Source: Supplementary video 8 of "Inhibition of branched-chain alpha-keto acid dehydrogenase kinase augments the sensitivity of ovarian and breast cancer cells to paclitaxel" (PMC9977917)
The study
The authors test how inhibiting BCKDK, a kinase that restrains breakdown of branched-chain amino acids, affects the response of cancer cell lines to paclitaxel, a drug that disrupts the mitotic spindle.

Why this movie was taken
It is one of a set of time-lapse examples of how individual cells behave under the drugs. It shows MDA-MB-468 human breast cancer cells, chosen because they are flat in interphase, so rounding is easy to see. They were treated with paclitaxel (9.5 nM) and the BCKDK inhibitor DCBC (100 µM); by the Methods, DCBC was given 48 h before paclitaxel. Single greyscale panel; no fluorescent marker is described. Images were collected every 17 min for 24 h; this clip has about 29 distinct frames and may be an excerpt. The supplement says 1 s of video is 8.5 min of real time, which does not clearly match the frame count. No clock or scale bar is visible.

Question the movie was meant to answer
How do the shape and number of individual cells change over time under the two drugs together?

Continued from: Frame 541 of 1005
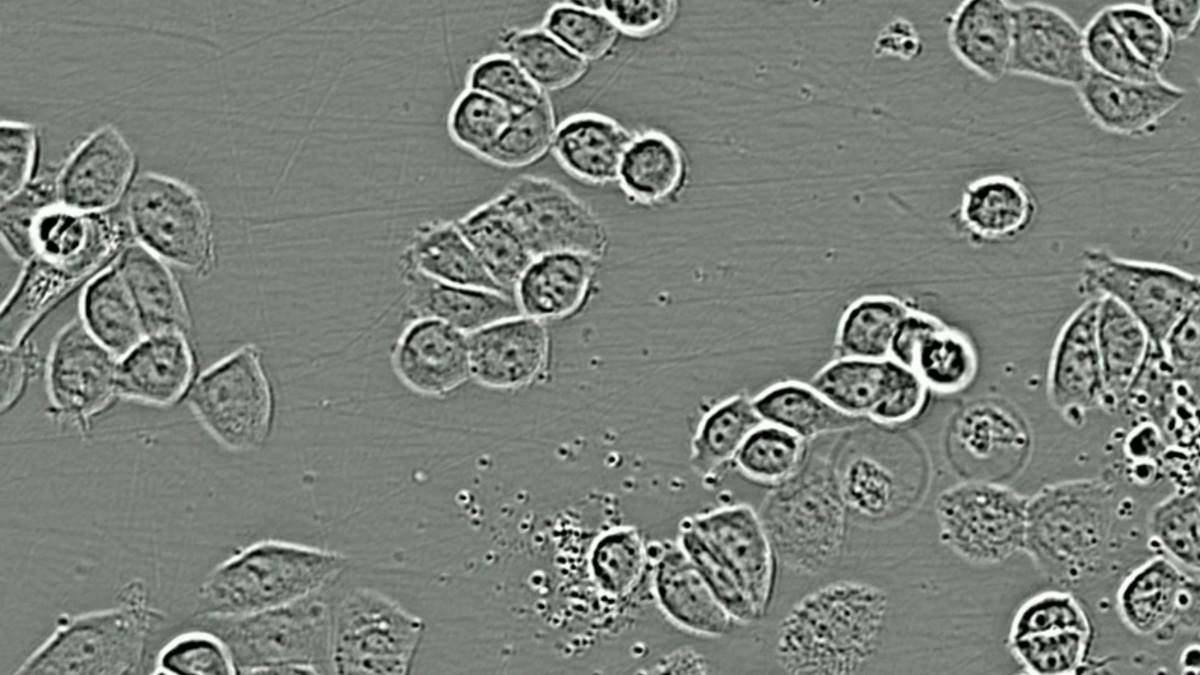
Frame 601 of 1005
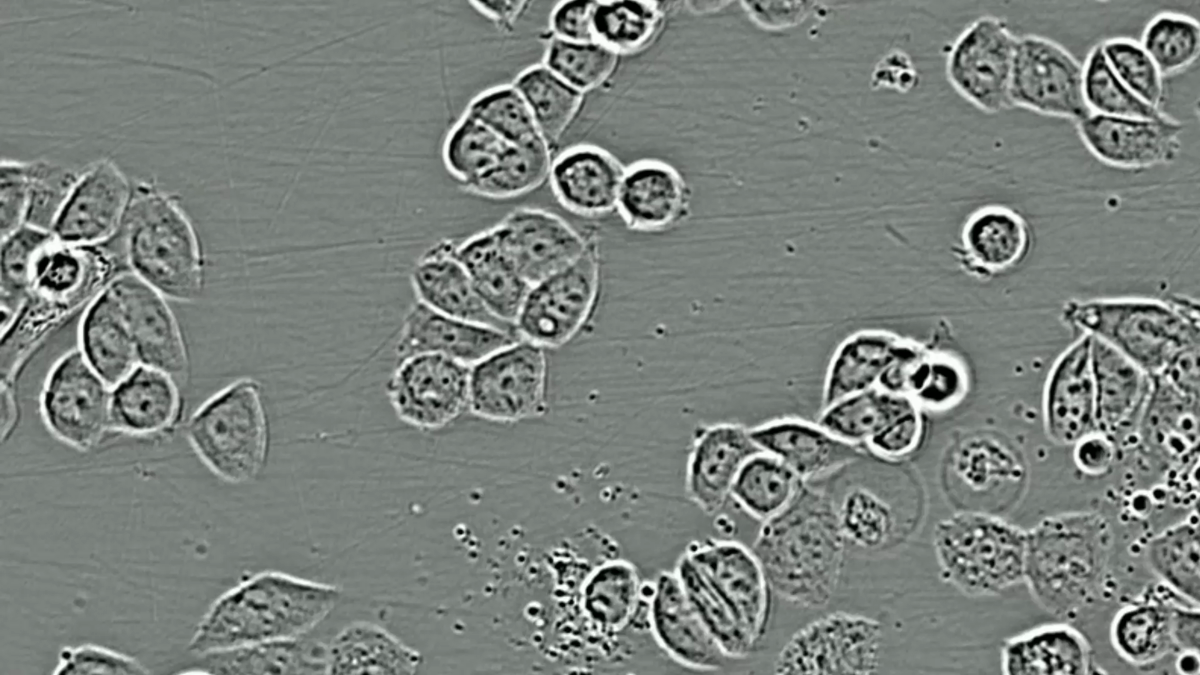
The refractile ball in the right-hand cluster has changed internally while the cells around it keep spreading. Its scattered clumps have merged into a few dense masses around a bright gap, and a dark wedge now lies against its inner side. The ball has stayed smooth and tightly rounded for almost 3 h, which fits chromosomes gathered abnormally in a prolonged mitosis as well as it fits condensing, dying contents; the wedge could also be a piece cleaving off or an overlapping neighbour, so its fate stays open. Beside it, the upper cell has flattened and drawn out toward the lower left. The small cell below keeps a straight border with its neighbour, so the two remain separate cells.

In the central island, the compact right-hand cell has spread into an elongated cell with a visible nucleolus and a round, vacuole-like body. This is another reversal of rounding without mitosis.

In the upper chain, one cell has become more refractile and darkly clumped, either entering mitosis or dying. The isolated cell stays round, with short ragged projections that are probably retraction fibres. I see no clear division.

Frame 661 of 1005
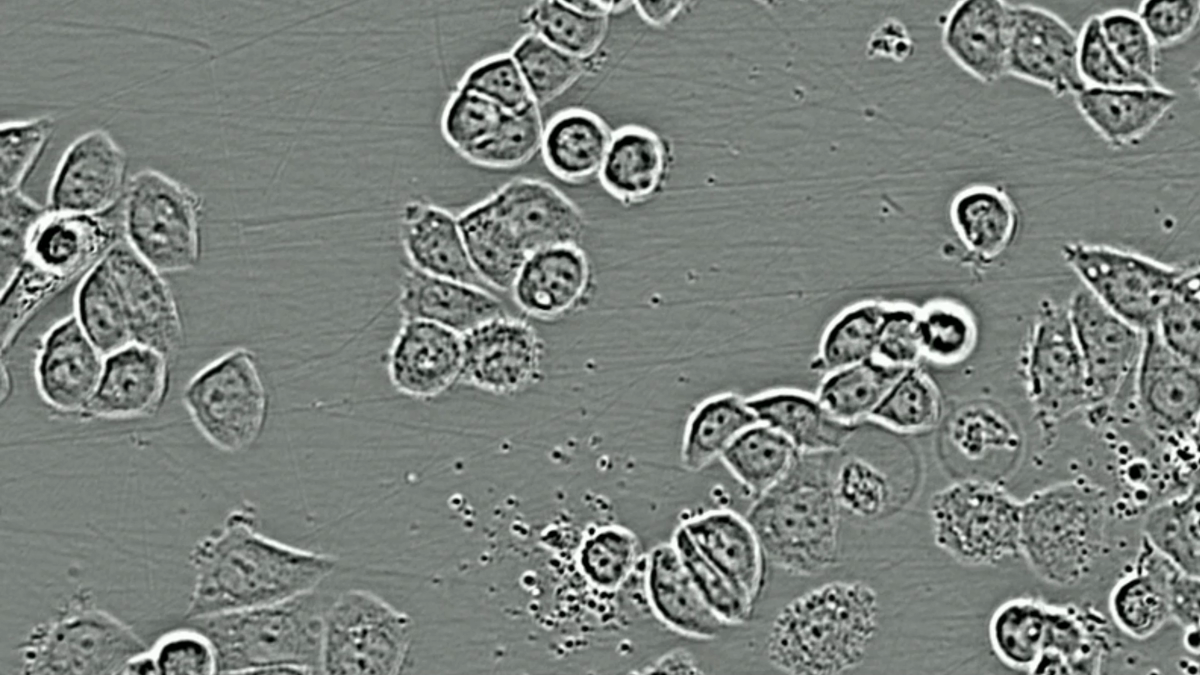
The small cell at the base of the right-hand cluster has spread into a broad triangle with nucleolus-like spots, so it is rebuilding adhesions as a living interphase cell, whether or not it was born in a division here. Above it, the dark wedge now looks like part of a compact cell squeezed between its neighbour and the refractile ball, which favours overlap over a piece cleaving off. The ball stays tightly rounded with dense clumps and has neither cleaved nor fragmented, so long mitotic arrest and slow death both remain possible.

In the central island, the vacuole-bearing cell has rounded up again with dark internal clumps. This could be mitotic entry or another contraction; no plate is resolvable. The cell at the lower right has drawn in to a serrated margin, probably retraction fibres.

The paired right-edge cells have flattened and grown ragged borders. At the lower right, a clumped cell now appears as a round body beside a lumpy one: division, blebbing or overlap. The clumped upper-chain cell is out of view, its fate unknown.

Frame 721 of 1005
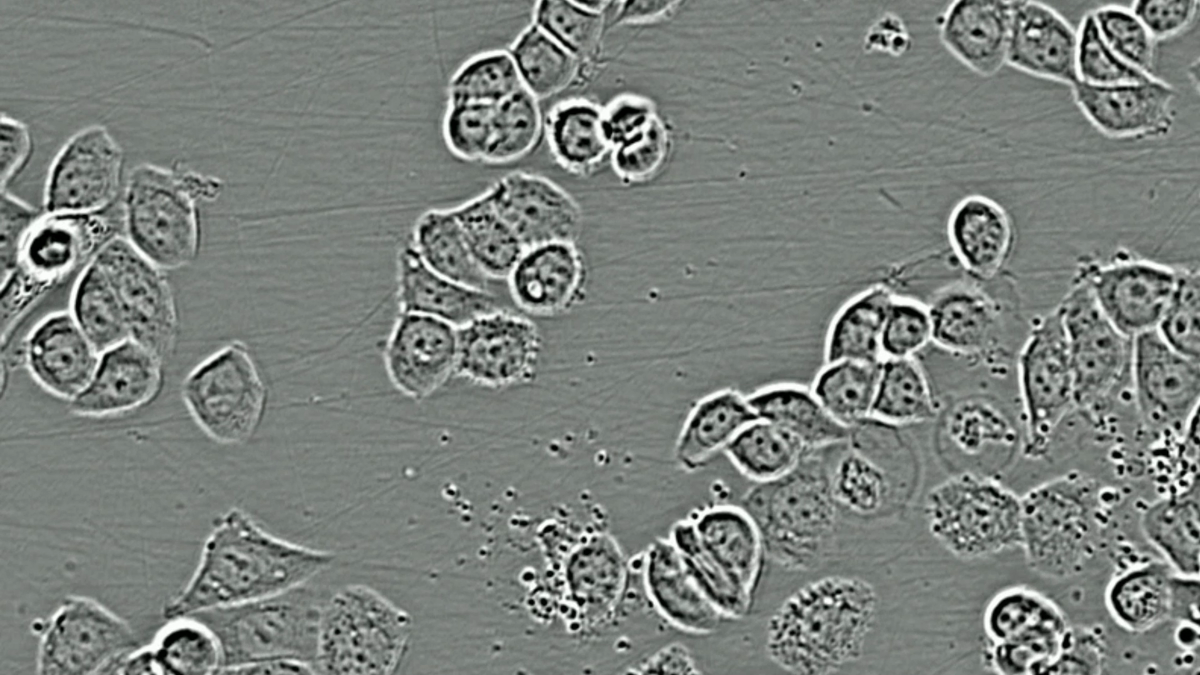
The refractile ball in the right-hand cluster was alive: in its place, within one 17-min interval, a flat cell with nucleolus-like spots and a thin, spreading margin now lies against the cluster. It had been round for at least 3 h. Loss of the dense clumps and return of nucleolus-like spots fit mitotic exit. No furrow was seen and the cluster still holds eight cells, as it did at the start, so it probably flattened undivided. In other work on antimitotic drugs, such slippage occurs as cyclin B1 is slowly degraded during arrest, leaving a tetraploid cell (PMC3006339).

The outer of the two round cells below the upper chain has become two or three lobes separated by bright clefts. This may be cleavage, perhaps multipolar as damaged spindles can produce, but blebbing death would look similar. Its round partner remains compact.

The body in the vesicle heap has broadened and flattened, strengthening the case for a living cell re-attaching among debris. The central island's vacuole-bearing cell stays round, unresolved.

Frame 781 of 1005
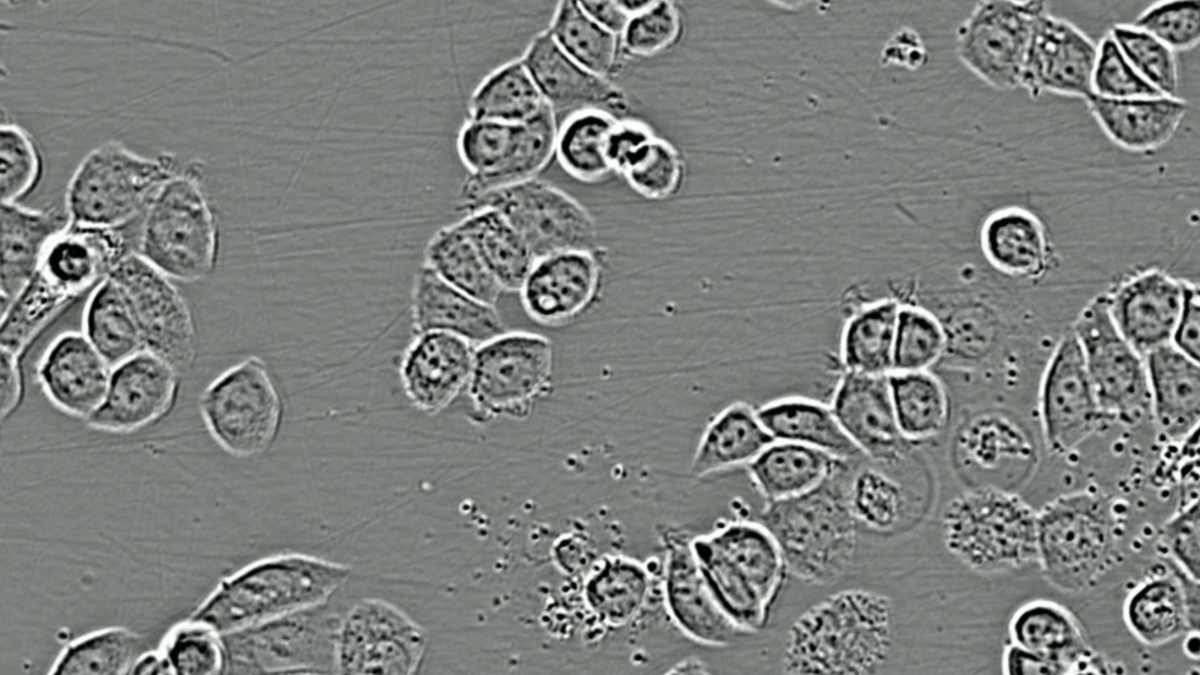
The lobed cell below the upper chain has resolved into two bodies: a small, dark, very refractile one partly tucked against the round partner and a smoother, paler, round one. Two bodies favour cleavage, but overlap makes their sizes unreliable, and a dying cell pinching into fragments is not yet excluded. Neither body has spread, so I cannot call it a completed division. Their round partner now shows a nucleus-like ring and spot, favouring interphase.

In the right-hand cluster, the cell that replaced the refractile ball has lost its bright rim and become a very thin, pale disc. Unlike the ghosts, it has no shrunken granular core; a faint nucleus-like outline with nucleolus-like spots remains, which favours extreme flattening after mitotic exit over membrane failure. Beside it, two cells have settled side by side with ragged outer margins.

Other cells are still adjusting adhesion: the lower-left pointed cell has withdrawn its tip, the left island's top cell has spread against its neighbour, and the isolated cell has rounded further.

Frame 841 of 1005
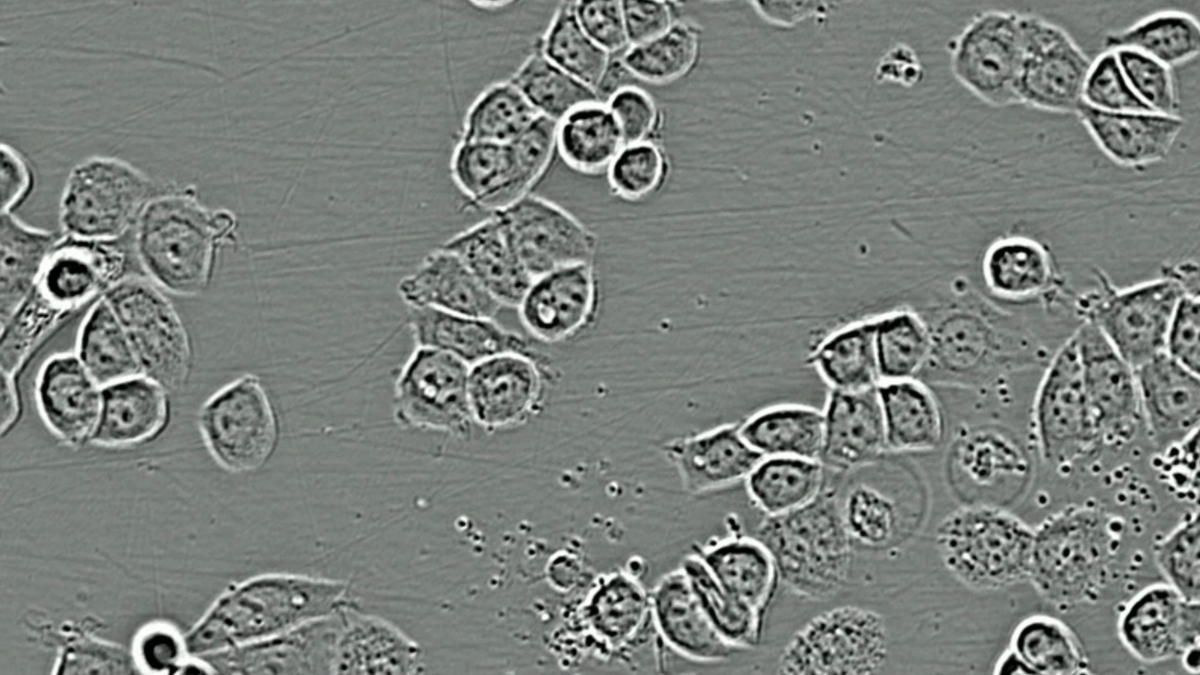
The lobed cell below the upper chain has completed a division rather than fragmenting. Its two products are now separate, similarly sized cells on either side of their round partner, each smaller than it. The upper one shows nucleolus-like spots, while the lower stays compact and dark. Two products fit a two-way split, but whether the chromosomes were shared evenly cannot be seen, and neither cell has spread. Farther up the chain, two interphase-looking cells lie side by side where the single round, darkly clumped cell stood before the field edge cut it off, so that cell probably divided too.

At the lower left, the round cell beside the elongated cells has contracted into a very refractile, dark-centred ball, either rounding for mitosis or condensing in death. The central island's vacuole-bearing cell has become more angular and elongated, favouring another reversible contraction over mitotic arrest.

In the left island, one cell has put out a small bleb-like loop but keeps a clear nucleus and nucleolus, so this looks like local cortical activity rather than death. The pale disc in the right-hand cluster persists.

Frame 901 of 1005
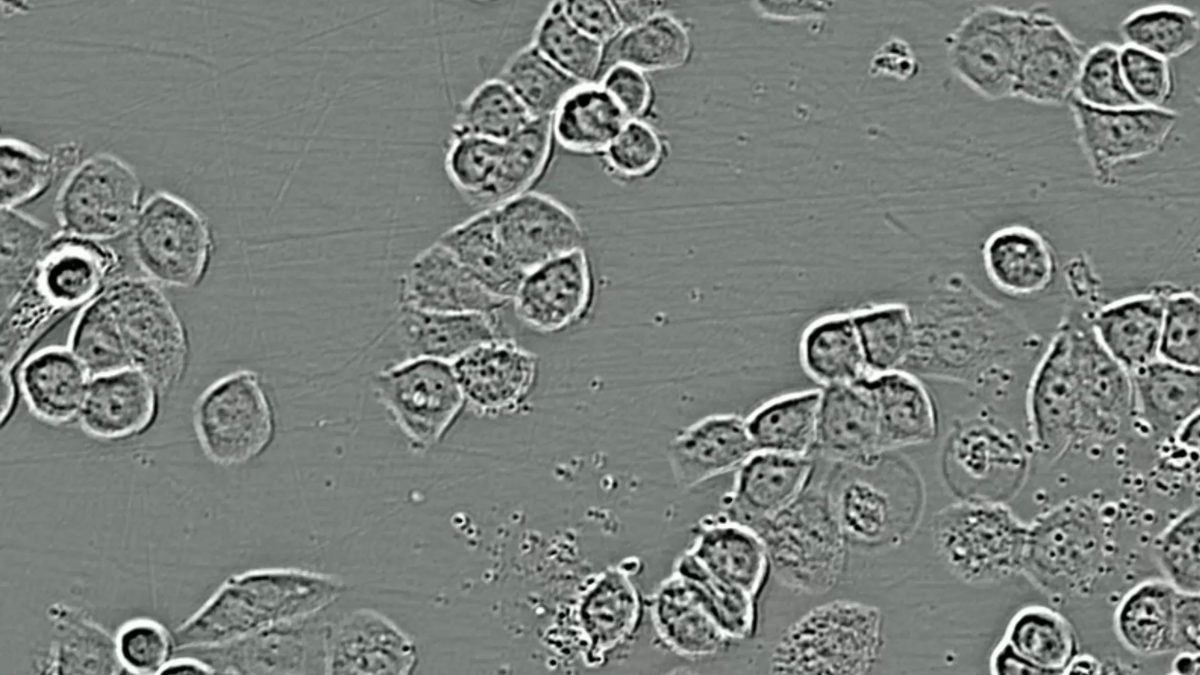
The two presumed daughters below the upper chain now look more alike: the lower one has lost its dark, compact interior and shows nucleolus-like spots, with short ragged projections outside. That fits a cell re-forming its nucleus and beginning to re-attach after mitosis, and strengthens the two-way division, though equal chromosome sharing remains invisible. Their larger partner has lost its nucleus-like ring and gained dark clumps around a brighter centre, so my interphase reading is weaker; it may be entering mitosis or becoming stressed.

At the lower left, the dark-centred ball has become less refractile with textured contents, which argues against terminal condensation. The left island's cell has withdrawn its bleb-like loop and contracted with its nucleus intact, supporting reversible cortical activity.

In the central island, the bright body is no longer visible in the right-hand cell, whereas the lower-left cell, which carries bright vacuole-like bodies of its own, stretches to a point as its neighbour contracts to a serrated rim. The pale disc in the right-hand cluster now extends as a broader, thin sheet with nucleolus-like spots, favouring an extremely flattened living cell.

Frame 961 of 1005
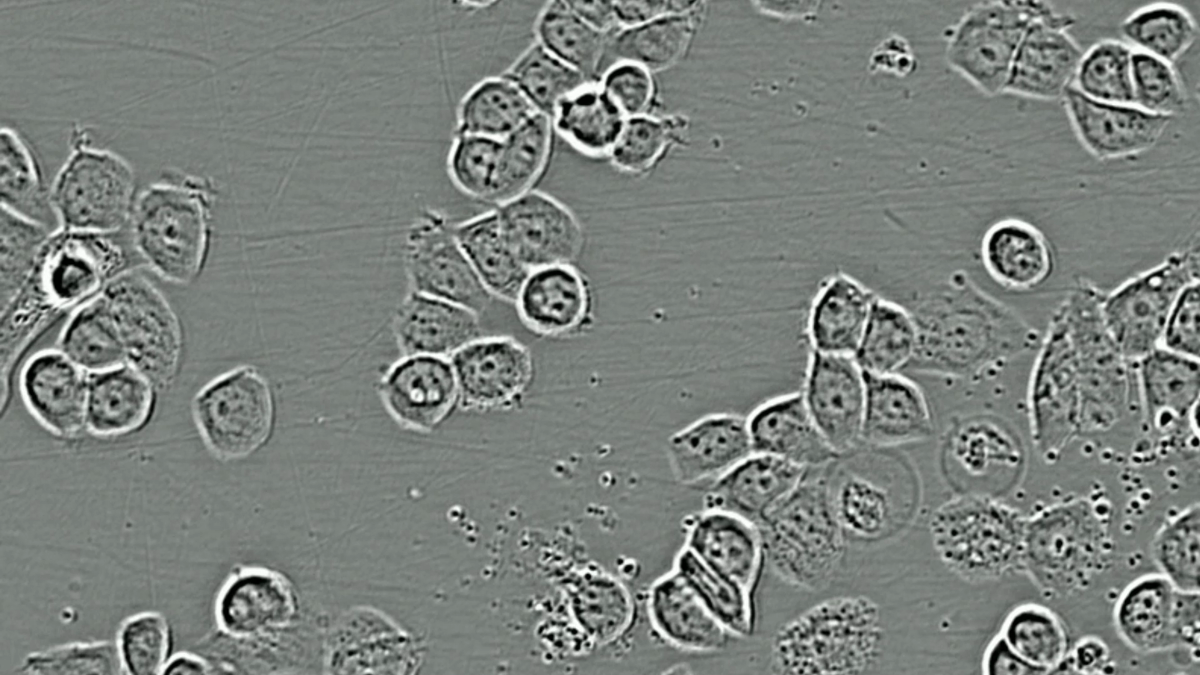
The lower daughter below the upper chain has flattened and put out a ragged margin, as expected of a cell rebuilding adhesions after mitosis, while its sister stays compact. Their larger partner has become angular and darkly clumped, with no plate or cleavage, so stress or early death now seems at least as likely as mitosis.

Three cells have newly contracted. At the lower left, an elongated cell has become a refractile ball within one interval, and the central island's right-hand cell has turned from angular to a tight, refractile ball with dark internal clumps; either could be entering mitosis, but reversible contraction has been common here. The island's lower-left cell has withdrawn its point and rounded, yet keeps a flat skirt, a nucleus and bright vacuole-like bodies, which favours interphase contraction. The neighbour beside it has meanwhile smoothed its serrated rim.

In the right-hand cluster, four cells have realigned into a flatter, close-packed sheet with nucleolus-like spots. The pale cell beside them shows a nucleus-like outline with spots inside its thin sheet, favouring an extremely flattened living cell over a ghost. The body in the vesicle heap has broadened and paled but keeps a smooth rim and internal spots, consistent with a living cell spreading among debris.

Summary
MDA-MB-468 cells hold their flat shape through adhesions and cortical tension, and they round up both for mitosis and when attachment weakens. The clip holds 17 distinct images, one every 60 file frames; at 17 min each it covers about 4.5 h.

Two refractile cells in the upper chain, one with a plate-like band, were replaced by four small cells between frames 1 and 181 (within 51 min). In the central island, the upper-left cell marked by the authors' arrow began rounding at 121 (34 min), was compact at 181–241 and had divided by 301 (85 min), taking the island from six cells to seven; both daughters had flattened by 541 (2.6 h). Below the upper chain, one of two round cells became lobed at 721 (3.4 h) and formed two cells by 841 (4.0 h). A right-edge cell became lumpy and broke into vesicles at 181–301 (0.9–1.4 h). Two cells that were round from the start flattened without visible division: one in the upper-right group at 481 (2.3 h) and one in the right-hand cluster at 721 (3.4 h). Other cells rounded and re-spread with nucleoli visible, so mitosis did not explain most shape changes. The two ghosts, dead at the start, stayed inert.

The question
The movie answers partly. Shape was highly dynamic: cells rounded, re-spread, retracted and extended ragged margins, often reversibly (frames 241, 481, 601, 721, 961). Number rose by two in the upper chain (1 to 181), one in the central island (241 to 301) and one below the chain (661 to 841), and probably by one more high in the chain (601 to 841, partly out of view). One death was fairly clear at the right edge (181–361). The right-hand cluster stayed at eight cells and the upper-right group at six, so their long-rounded cells probably flattened undivided. Division, exit without division and death therefore coexist under the two drugs, and the marked cell shows that mitosis can be short, its compact stage lasting roughly 35 to 50 min.

Total number cannot be counted reliably, because cells overlap and cross the field edge. With chosen examples and no matched untreated or single-drug field or chromosome marker here, no effect can be assigned to either drug or their combination.

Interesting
First, the right-hand cluster's ball was round for about 3 h, showed two dark halves across a bright line for part of that time (181–361), and then became an unusually thin cell with nucleolus-like spots (721–961). It may have slipped from mitosis, or begun cleavage and reversed it, leaving a tetraploid or multinucleated cell. The upper-right ball behaved similarly. Confidence is moderate that they flattened undivided, and low that they were mitotic. H2B-fluorescent imaging and a cyclin B1 reporter would test this.

Second, a round, dark-centred body stays on or within an elongated, granular cell of the left island from frame 1 to 961, neither spreading nor dispersing. It could be an engulfed cell or corpse, or simply one lying on top. Confidence is low; confocal stacks with membrane and LAMP1 labels would distinguish these.

Third, dead cells take two forms: swollen ghosts with persistent rims, and vesicle-shedding fragments at the right edge. This could mean separate death routes, or late and early stages of one. Confidence is high for the forms and low for the mechanism. Annexin V with propidium iodide, caspase inhibition and a DCBC-only control would test it.

